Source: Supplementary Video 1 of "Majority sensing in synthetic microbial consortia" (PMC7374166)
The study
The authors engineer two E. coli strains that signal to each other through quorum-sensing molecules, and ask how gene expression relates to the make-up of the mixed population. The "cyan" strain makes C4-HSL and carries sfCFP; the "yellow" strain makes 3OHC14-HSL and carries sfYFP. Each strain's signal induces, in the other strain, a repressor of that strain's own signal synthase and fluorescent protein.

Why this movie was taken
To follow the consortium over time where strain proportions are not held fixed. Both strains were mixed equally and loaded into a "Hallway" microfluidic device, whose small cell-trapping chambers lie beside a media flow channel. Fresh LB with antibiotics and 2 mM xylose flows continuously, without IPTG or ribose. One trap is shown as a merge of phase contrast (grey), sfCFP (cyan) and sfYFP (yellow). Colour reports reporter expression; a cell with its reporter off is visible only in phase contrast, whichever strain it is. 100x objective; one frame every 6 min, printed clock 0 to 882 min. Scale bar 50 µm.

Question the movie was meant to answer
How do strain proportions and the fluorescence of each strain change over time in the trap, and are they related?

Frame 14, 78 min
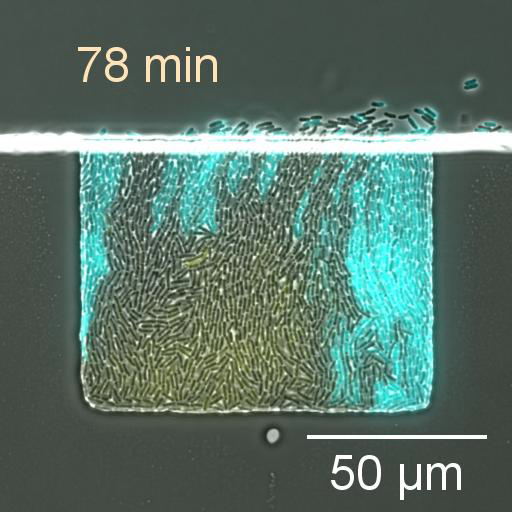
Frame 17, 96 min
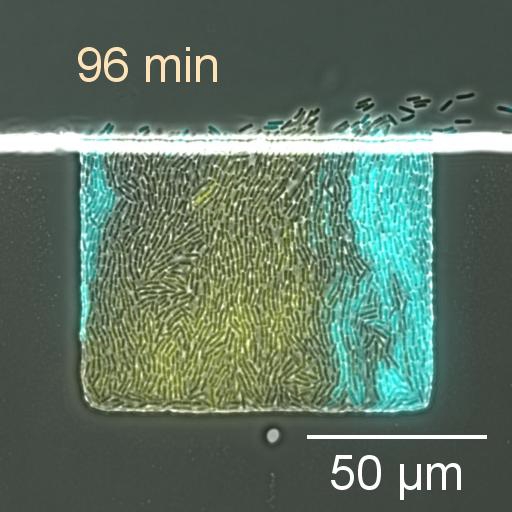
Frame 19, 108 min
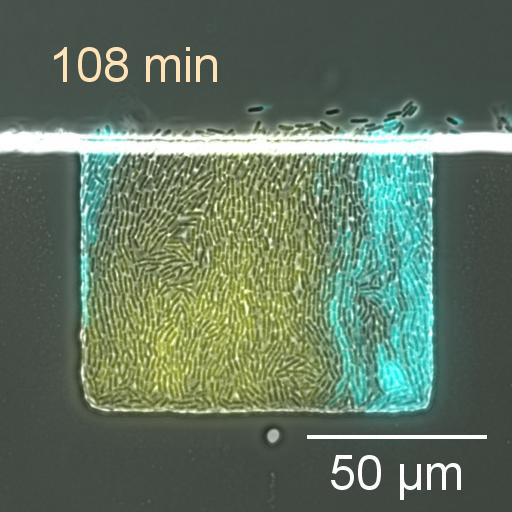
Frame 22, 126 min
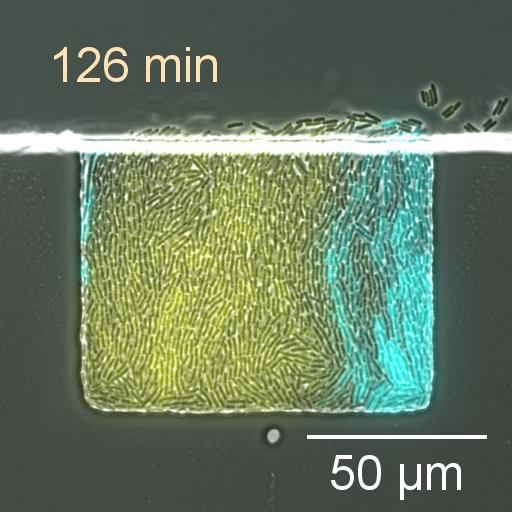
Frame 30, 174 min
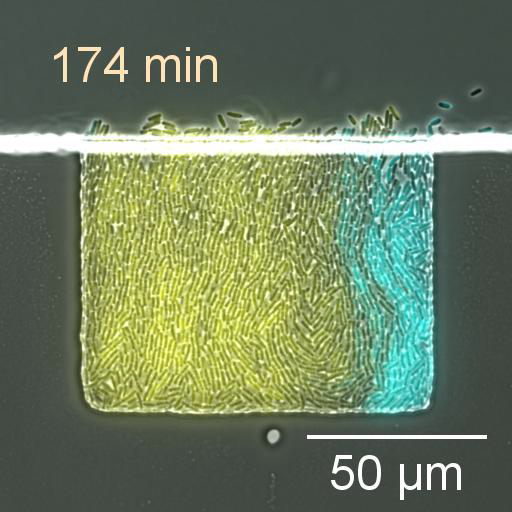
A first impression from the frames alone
Both strains express together for about two hours, and sfCFP even rebounds while sfYFP rises. Simple mutual repression predicts that one strain silences the other. Here sfYFP is clearly rising from about 78 min, yet the sfCFP band still expresses at 174 min and partly at 204 min. The band looks dim and patchy at 108-126 min, then brighter at 150 min as a bright corner lineage spreads along it, all while sfYFP strengthens. sfCFP fails only when its strain holds roughly a fifth of the width. The two strains may have different switching thresholds, leaving a composition range where both are on, or the 3OHC14-HSL-driven repressor may take several generations to build up.

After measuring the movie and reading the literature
Both strains glow during a slow handover
When yellow bacteria overrun cyan ones that silence each other by chemical signals, both colours stay on together for about two hours, and most of the cyan band's apparent re-brightening looks like a bright family of cells spreading rather than cells turning back on.

What is untested comes first: no signal, repressor or raw channel was measured, and no trap held strain fraction fixed, so the cause is inferred.

Two strains that silence each other should, in the simplest picture, swap colours cleanly. Here they do not. Yellow climbs steadily from about 72 min, while the remaining cyan band stays bright until about 168 min and is gone by about 265 min. Both reporters exceed 40% of their own maximum from 96 to 210 min. Background is steady, no frames repeat, and clipping after 96 min is slight. Co-expression appears in 4 of 4 majority-wins movies.

The claimed rebound is weaker. The mean over cyan-positive pixels rises about 7% between 120 and 156 min, and more near the back wall. Cells flow from the back wall to the mouth, so a fixed position samples different families; the kymograph shows streaks running outward. Following matched patches, the median change is negative in 15 of 15 steps from 66 to 150 min, although the mean over patches present rises from 79 to 87. The method detects real brightening in early cyan and in rising yellow. Against this, back-wall cells alone are slightly positive in 2 of 7 sampled steps, and the method reads slightly negative when the mean is flat, so a small true rise there is not excluded. The near-mouth rise is too large to be cell brightening. Mainly, a bright corner lineage replaces dimmer ones.

Why does cyan persist? Nearly constant brightness in back cells over about 70 min at a 31-min doubling needs continued synthesis (inference). Shut-off steepens about 75 min after yellow takes the majority. Cyan collapses at nearly constant fraction in 2 of 4 movies, which favours slow build-up of signal and repressor. Against a simple delay, Video 5 overlaps for about 350 min, and in Video 4 cyan stays partly on for hundreds of minutes with yellow above 0.9. A graded overlapping response, the unequal thresholds in the authors' model, or spatial segregation may contribute; yellow brightens away from cyan domains at 22 of 24 time points, though edge blur and position confound this.

As an observation this is not new. Fig 6a plots the plateau, bumps and yellow rise for this trap; Supplementary Fig 9 plots long overlaps; the text says cyan is 'eventually' shut off. What is left is a caution, tested in one movie, that lineage sorting can raise a masked mean (Methods). Interest is low.

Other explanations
1. Pure composition threshold (quasi-steady). FOR: cyan half-off at yellow fraction about 0.7-0.77 in 3 of 4 movies (Videos 1, 3, 5, by eye), near Fig 2c; the model uses unequal thresholds theta1 0.46e3, theta2 1.0e3. AGAINST: collapse at nearly constant fraction in 2 of 4; Video 4 remains partly on above 0.9. About 0.15 as sole cause; likely contributory.
2. Spatial protection by segregated domains. FOR: yellow in non-cyan pixels rises with distance from the cyan domain at 22 of 24 time points in 4 movies (e.g. Video 1, 132 min, 44 to 90 over about 150 px). AGAINST: flat or falling at 2 of 24 (Video 3 at 276 min, Video 5 at 210 min), last bin dips in a few others; confounded with edge blur, position and lineage; persists at 204 min while cyan dims. About 0.25 as the main cause; may explain Video 4; untested.
3. Residual protein only. AGAINST: back cells lose almost nothing per step for about 70 min at a 31-min doubling, which needs continued synthesis. About 0.05.
4. True sfCFP re-activation as the rebound. AGAINST: 15 of 15 medians negative. FOR: 2 of 7 back-cell medians slightly positive, and possible bias as large as the effect. About 0.2 for a small back-wall contribution.
5. Display scaling, drift or focus. AGAINST: stable background, little clipping after 96 min, and Fig 6a made from raw values shows the bumps. About 0.05.

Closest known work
PMC7374166 (source, opened) is nearest: same trap, same curves, same overlap. What is left: it does not separate lineage sorting from expression change.
PMC7228966 (passages opened): two-strain E. coli consortium with C4-HSL and 3-OHC14-HSL in microfluidic chambers; in its sender-receiver pair, receiver expression falls with distance, and in the oscillator the lag between strains grows with separation. It is an activator-repressor oscillator in separated chambers, not co-repression in one trap.
PMC7290156 (abstract only): synthetic toggle in a gradient makes abutting stripes; single strain.
PMC8489724 (abstract only): modelling of strain dynamics in traps; no rebound in the abstract.
Alnahhas et al. 2019 ACS Synth Biol, cited by the authors, was not found and not read.

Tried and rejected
Fixed-box intensity as evidence of a rebound: rejected, boxes sample different lineages as material flows through; one box lay outside the trap. The first ROI ran past the back wall and missed the mouth; replaced by a check. B-R as cyan measure is contaminated by yellow; G-R and G-B used instead, though not true unmixed channels. Fully excluding re-activation: withdrawn, because the material-change method may be biased by -0.02 to -0.03 per step. Dark cells between cyan streaks were not assigned to a strain, so means cover ON pixels only, which props up the late mean. ON area is not strain fraction once cyan dims; the paper's fractions, read by eye, were used there.

